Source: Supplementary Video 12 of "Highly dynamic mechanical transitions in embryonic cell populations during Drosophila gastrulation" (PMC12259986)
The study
The authors use line-scan Brillouin microscopy, coupled to a fluorescence light-sheet microscope, to map material properties of cells in living Drosophila embryos during gastrulation. The Brillouin shift serves as a proxy for the longitudinal modulus (a measure of stiffness at GHz frequencies).

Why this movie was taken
It is a genetic test of how folding of the mesoderm (ventral furrow formation, VFF) relates to the Brillouin shift. Left column: twist1 heterozygous embryo (control); right column: twist1 homozygous mutant. Top row: membranes (CaaX-mScarlet, inverted grey, so signal is dark). Bottom row: Brillouin shift map of the same embryo, 4.98 (dark purple) to 5.22 GHz (yellow). Views are cross-sections, with the ventral side probably at the top, as in the related movies. The clock runs from -4.14 to 74.52 min, about 2.07 min per frame; time zero is not stated for this movie. The left recording ends before the right and is replaced by a text card. Blue scale bar: length not given.

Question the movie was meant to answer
How do tissue shape and the Brillouin shift change over time in twist homozygous embryos compared with heterozygous ones?

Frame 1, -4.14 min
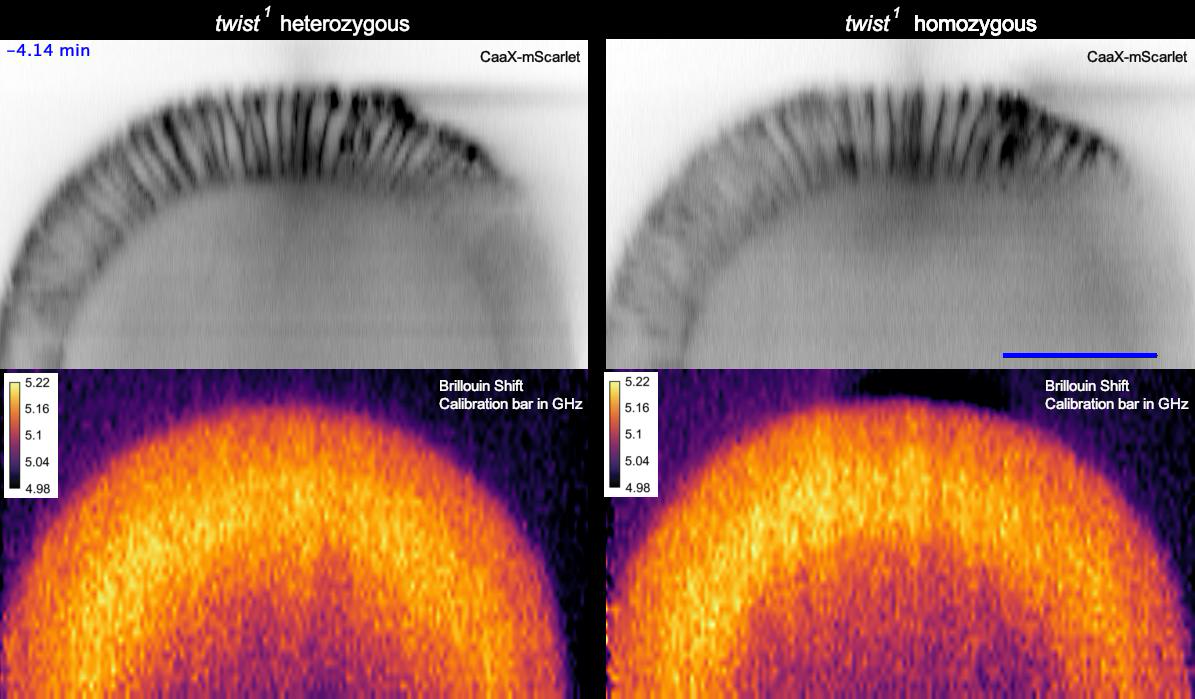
These are two embryos at the end of cellularization or the very start of gastrulation, each still a single sheet of tall columnar cells around the yolk, with apices facing outward. CaaX-mScarlet marks the plasma membranes, and their long, roughly parallel lateral sides run from the surface toward the yolk in both embryos. Neither ventral midline, probably uppermost, is indented.

Normally, Twist and Snail specify the ventral cells as mesoderm. Twist switches on genes such as fog and T48, which recruit Rho signalling and actomyosin to the cell apices. The apices constrict, and the cells lengthen, then shorten as the sheet folds inward. One working copy of twist is generally enough for this. When Twist is depleted, contractile pulses still occur but more of them relax instead of being held (PMC4445457).

The experiment asks whether changes in the mesoderm's Brillouin shift need this programme and the folding it drives. For now the genotypes look alike: the shift is highest in a band around the basal ends of the cells, reaching into the cytoplasm just beneath them, lower toward the apices and lowest in the deeper yolk. No ventral patch stands out, but one side is higher from the start, more so in the homozygote. The shift also depends on density, refractive index and water content. In a related recording, lipid droplets gather in a similar basal layer, so this band may reflect cytoplasmic contents rather than stiffness alone.

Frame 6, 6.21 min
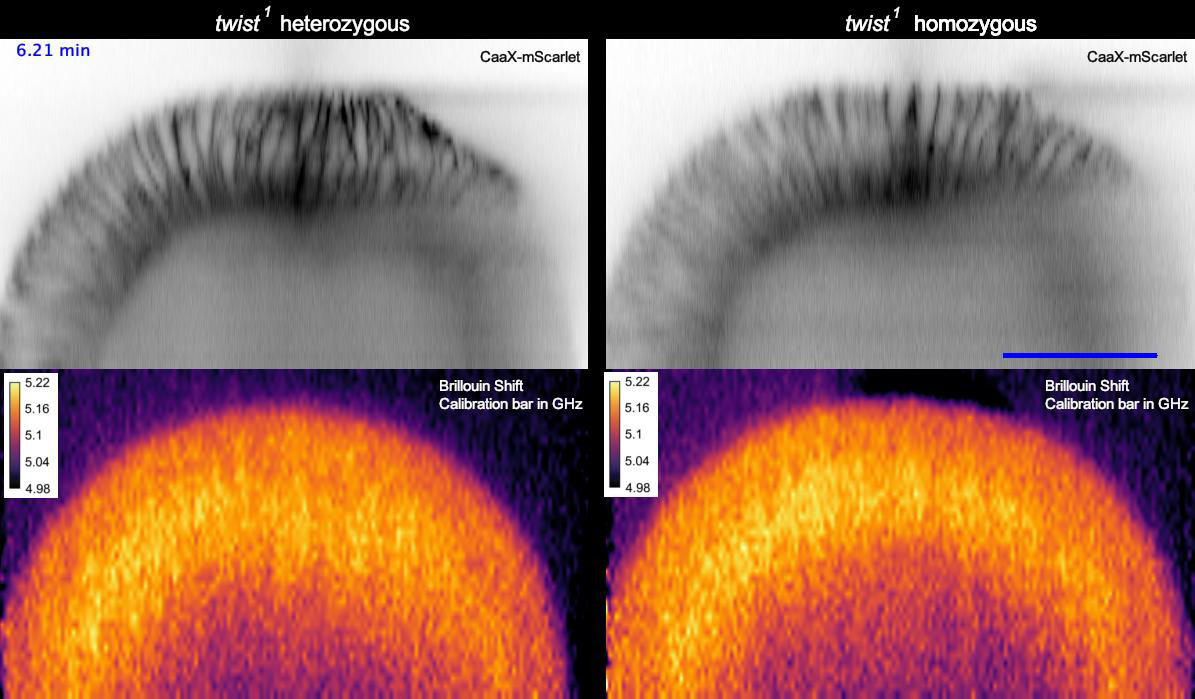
Both epithelia are still deepening. Their lateral membranes reach farther toward the yolk while the apical surface stays put, so the ventral cells are roughly a quarter to a third taller. Cellularization was therefore probably still finishing at the first frame. Membrane delivery to the lateral sides would explain lengthening in both genotypes and suggests that this step does not need Twist.

A difference is now appearing at the apices. In the heterozygote, from about 2 min, ventral cells crowd together at the surface, with narrow apices and curved or tilted lateral sides. This fits early apical constriction under Twist targets such as Fog and T48, although myosin is not labelled. The homozygous cells remain more evenly columnar. Neither sheet has a clear furrow.

The heterozygote's high-shift basal band looks patchier around the ventral midline, whereas the mutant's remains more continuous. The difference is small against the noise, and neither embryo shows a distinct mesodermal rise in Brillouin shift yet.

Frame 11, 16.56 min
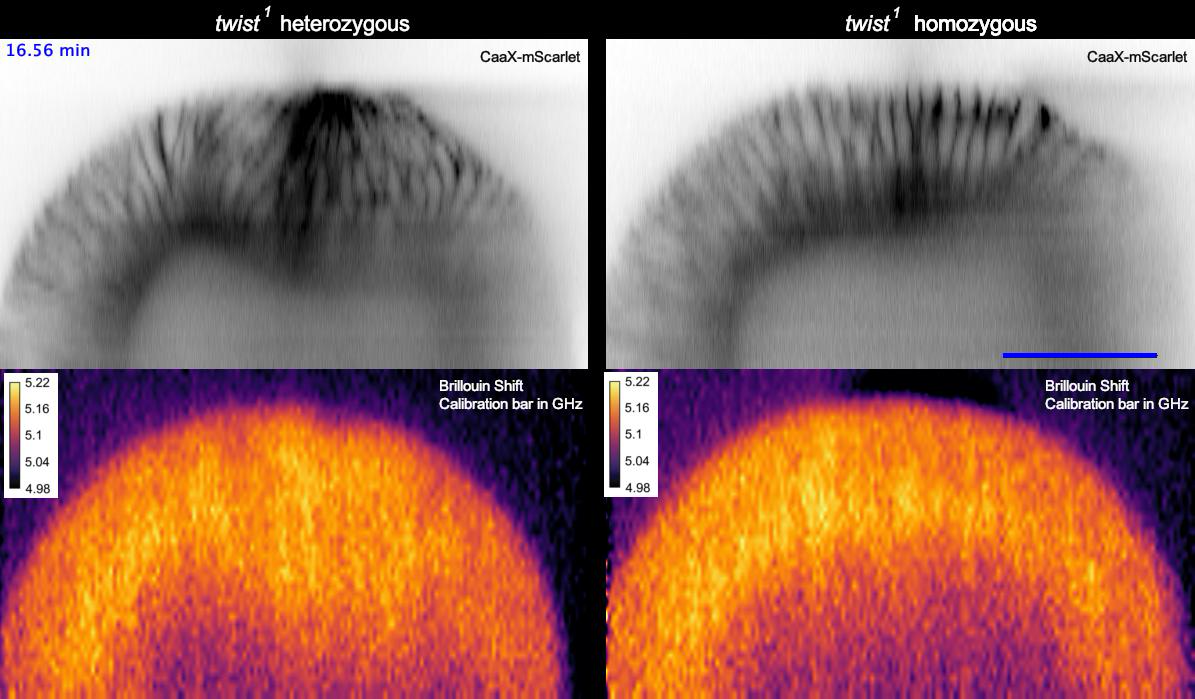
The heterozygote's mesoderm is now in sustained apical constriction. Its ventral cells have drawn their apices into a tight cluster, and their lateral membranes fan out from it toward wider basal ends. These wedge-shaped cells are also lengthening: from about 10 min their bases push into the yolk as a growing bulge, and at the midline the sheet is now roughly half again as deep. The outer surface shows at most a slight notch, so this is the lengthening phase before invagination. Probably, contracting apical actomyosin displaces nearly incompressible cytoplasm basally, while cells on either side are pulled toward the midline.

The homozygous cells deepen only slightly and stay columnar, without a shared focus, as expected if Twist is needed to make constriction persist.

By 14–16 min, high Brillouin shift in the heterozygote spans much of the midline cells' height, nearer the apices than before, whereas the mutant keeps its basal band. This may reflect stiffening, or organelles and cytoplasm redistributed as the cells change shape.

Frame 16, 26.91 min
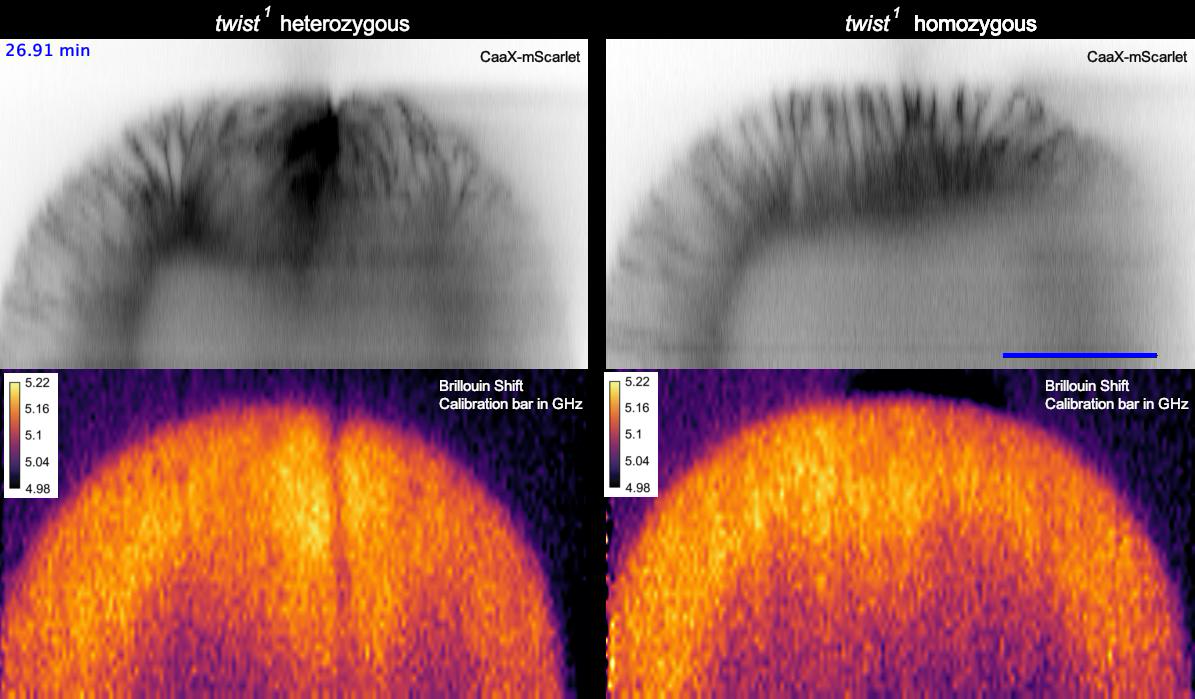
The heterozygote's mesoderm is now invaginating. A notch forms over the constricted apices at about 18–21 min and narrows into a steep cleft by 23–27 min. Just beneath it lies a dense membrane mass, probably the constricted apices with crowded lateral membranes. The apices begin to sink while the basal edge hardly advances, consistent with mesodermal cells shortening. From about 19 min, columnar cells beside the wedge-shaped mesoderm converge at their bases. In a related wild-type recording such a hinge lies just outside the marked mesoderm, so this is probably the ectodermal margin.

High Brillouin shift now concentrates beside the cleft, most strongly on one side: it rises by about 0.01 GHz in the central cells after 17 min while falling on the flanks, supporting a mesodermal rise during folding. It overlaps the packed membranes, so packing and cytoplasm could contribute as well as stiffening. The thin low-shift line probably includes fluid in the cleft, but its extension toward the yolk may be an optical shadow.

The homozygote makes no furrow. Its cells stay columnar, with some tilting and a slightly shallower basal edge on one side. Its high-shift band weakens at depth but reaches nearer the apices on the side that was already highest at the start. Loss of Twist thus removes the fold and the focused rise beside it, which does not yet separate gene programme from shape.

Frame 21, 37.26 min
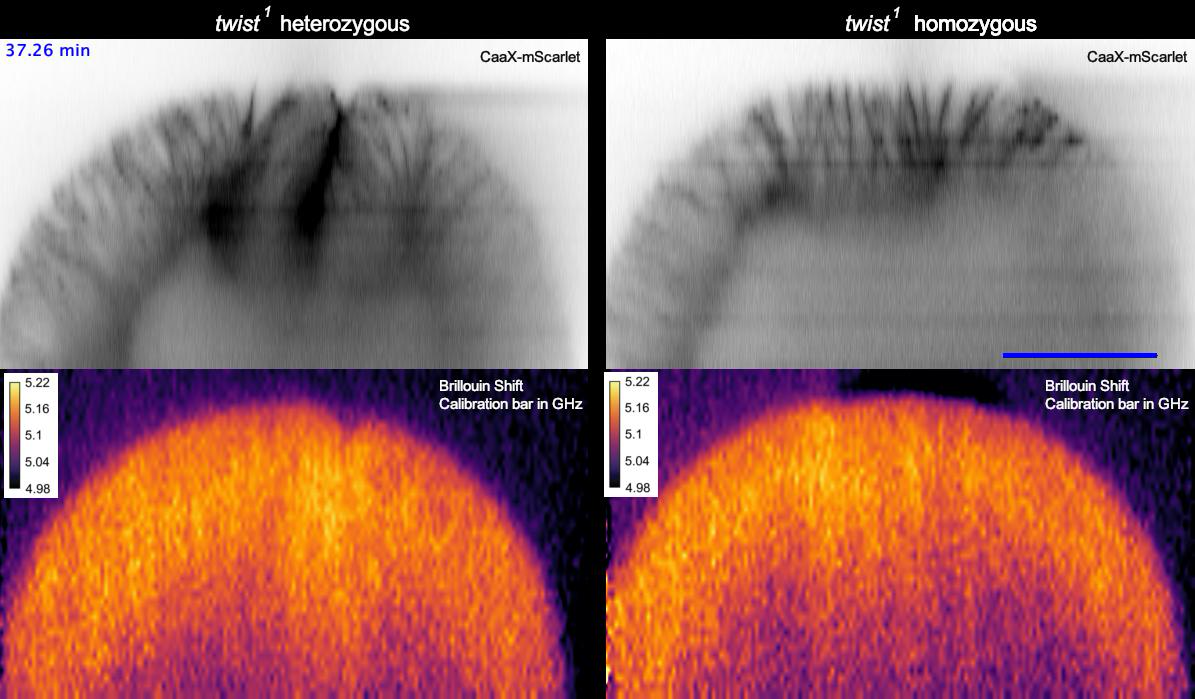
The heterozygote's mesoderm is sinking inward but is not yet enclosed. Between 27 and 37 min the dense membrane mass moves toward the yolk by roughly three quarters of the starting cell height, still joined to the surface notch by a thin, slanting line. By comparison with the related wild-type recording, this line is probably the mesoderm's own apical surfaces pressed together as the furrow deepens. The ectodermal margins are still far from it on both sides, but from about 31 min their basal convergences close in, narrowing the gap by about a fifth.

High Brillouin shift beside the cleft is strongest until about 29 min, then falls by about 0.016 GHz by 35 min, leaving a patch beneath the notch. The 37 min map largely repeats the one before it. The rise looks transient, falling while the mesoderm is still moving in; relaxing tension or less cell packing could explain this. The low-shift line also fades, fitting loss of fluid from the cleft.

The homozygote still makes no furrow. Its sheet becomes shallower, and from about 31–33 min cells converge at their bases in two places with columnar tissue between them, opposite to apical constriction. These may be the borders of the uninternalised mesoderm, pressed by the ectoderm, which still moves ventrally in snail twist double mutants that lack a furrow (PMC4846315). A modest high-shift patch lies between them, but it is declining from a side that was high from the start, so it is not a new rise.

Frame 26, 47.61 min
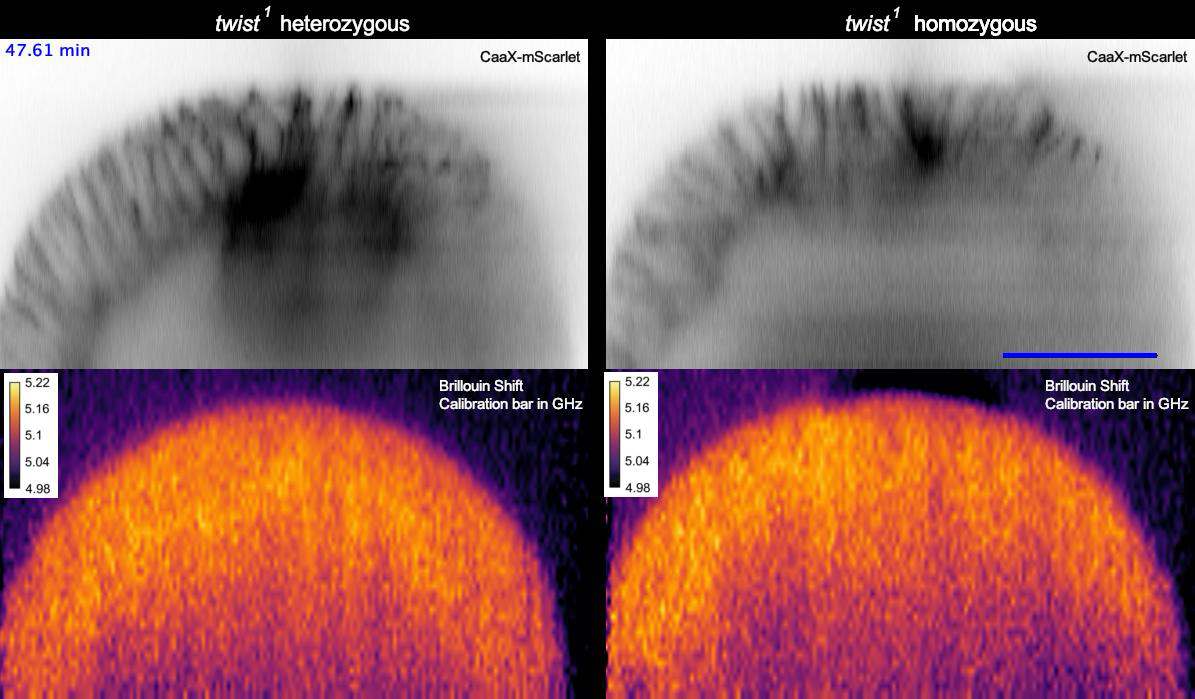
The heterozygote's ectoderm is now closing over the internalised mesoderm. The notch shallows by about 39 min and is gone by 41–43 min, and the line of pressed apical surfaces beneath it fragments and fades. The ectodermal margins draw together, so the gap between their basal convergences narrows by about another third. One convergence, which has moved steadily inward since 31 min, becomes a dense membrane mass beneath the ectoderm by 43 min. It is therefore probably ectodermal margin rather than repacking mesoderm; in the related wild-type recording a similar mass lies just outside the marked mesoderm. Lateral ectodermal cells settle into a regular columnar sheet.

The high-shift patch fades with closure into a broad subsurface band, supporting a transient rise. The dense mass is no higher in shift than lateral ectoderm at the same depth, whereas the furrow's packed membranes were, so membrane packing alone is a weaker explanation.

The homozygote's whole ventral sheet stays outside. One of its two basal convergences tightens into a compact focus without an obvious surface notch, and the other persists. The tighter one lies in a fixed strip of stronger fluorescence present in both embryos, so its density is exaggerated. The high-shift patch lies between the two and softens after about 43 min, so this elevation also changes without mesoderm internalisation.

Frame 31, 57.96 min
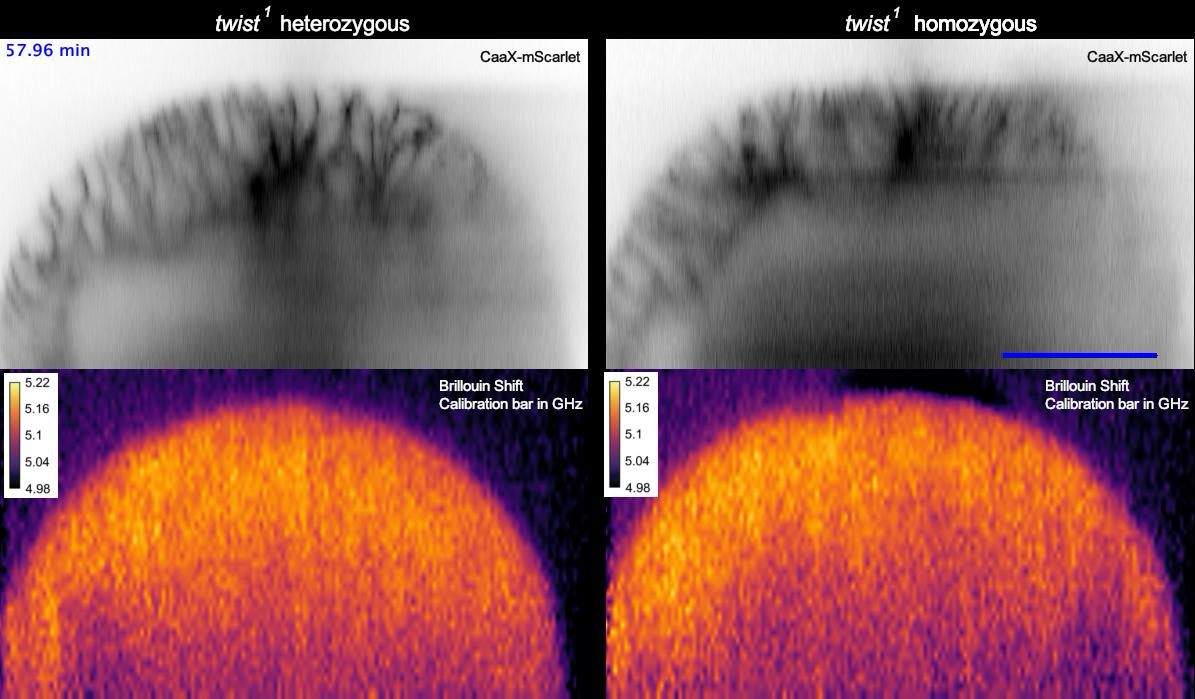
The heterozygote's ectodermal margins have drawn close together over the internalised mesoderm: by 54–58 min their basal convergences are about half as far apart as at 31 min. The dense mass at one margin stretches toward the yolk at about 50 min, then shrinks from about 52 min, and by 56–58 min looser membranes converge on both sides. After invagination the mesodermal tube normally collapses, flattens against the ectoderm and spreads, guided by FGF signalling (PMC3634451), but the mesodermal cells are not resolved well enough here to show this. The Brillouin shift stays in a broad band and does not follow the mass, again arguing against membrane packing as its main source.

The homozygote's ventral sheet still does not internalise. Its compact focus opens into a V at about 50 min, thickens, then shrinks, while the other basal convergence, present since 31–33 min, becomes denser. Between them a faint surface dent appears at 56–58 min. Local cell wedging or shallow buckling as the ectoderm presses ventrally would fit, as would germ-band movements through the plane. The high-shift patch still lies between the two foci. Its deeper part keeps falling, and its subapical part fluctuates by only a few thousandths of a GHz, so there is no clear recovery.

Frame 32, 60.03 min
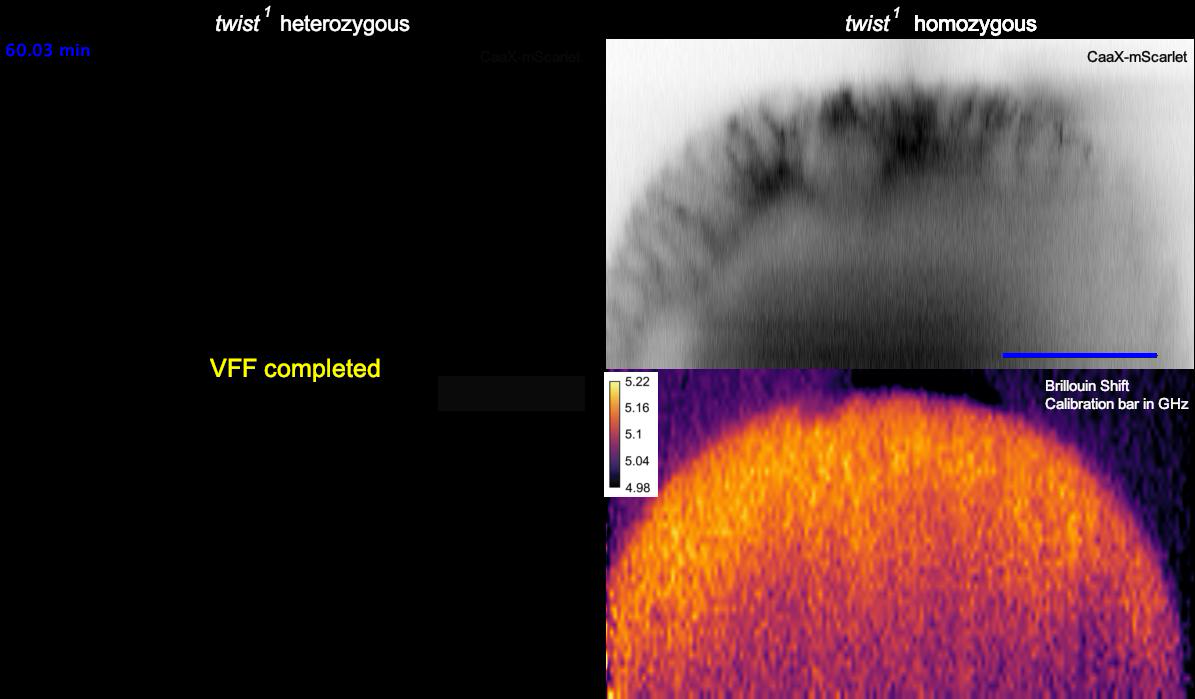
The control comparison ends here, with the heterozygote's recording replaced by a card stating that ventral furrow formation is complete. That agrees with the surface closure seen by about 41–43 min, but any mesodermal spreading can no longer be followed.

The homozygote's uninternalised ventral sheet is still rearranging. One basal focus becomes broader and less compact, and membranes fan outward from the other. Between them, membranes now gather near the apical surface beside the small dent, which has deepened slightly. Lying between the two convergences, these cells may be the uninternalised mesoderm, though cell fate is not marked. Local apical narrowing, shallow buckling as surrounding tissue moves, or cells entering the plane could produce this. One frame cannot show whether the cluster will persist, and it is not a ventral furrow.

The Brillouin shift stays high across the same flank as a diffuse band, with no distinct peak at the new apical cluster. Here, too, local membrane crowding does not predict the shift.

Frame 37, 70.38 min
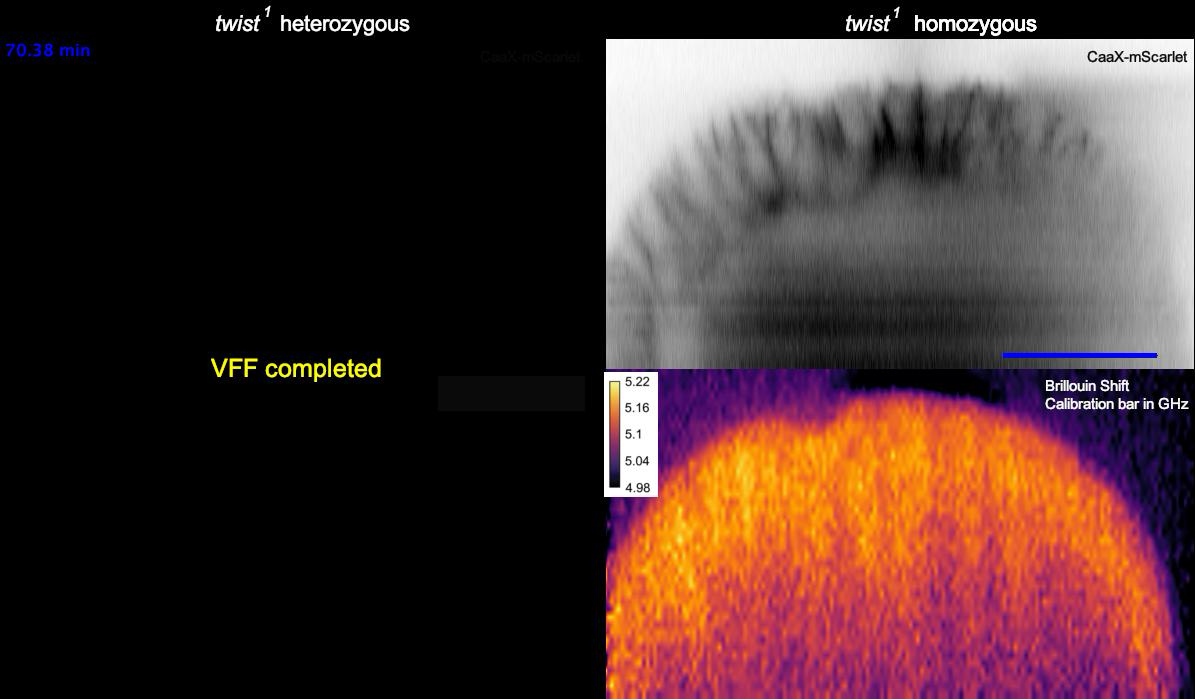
The homozygote's uninternalised ventral sheet is settling back towards a columnar layer rather than starting a late furrow. The apical cluster stays beside the dent until about 66–68 min and has dispersed by 70 min, and the nearby basal convergence thins to a small point beneath long, fairly regular lateral membranes, so both were temporary cell shapes. At the other focus, membranes appear packed into a dense column at 62–66 min, which then separates into distinct lateral membranes by 68–70 min. The column lies in the fixed strip of stronger fluorescence, so some of its density is optical; local squeezing and release, or germ-band movements through the plane, could explain the rest.

The surface dent deepens until about 64 min, then widens into a shoulder that is still present at 70 min. It outlasts the apical cluster by only a few minutes, so passive buckling under surrounding tissue is plausible but weak local apical contraction is not excluded.

High Brillouin shift remains strongest on the flank, broken into streaks along the cells' height. In the region of the dense column the deeper shift climbs gradually, by about 0.013 GHz between 60 and 70 min, and keeps climbing as the column loosens. Shift can therefore rise in this mutant without a fold and without lasting membrane packing.

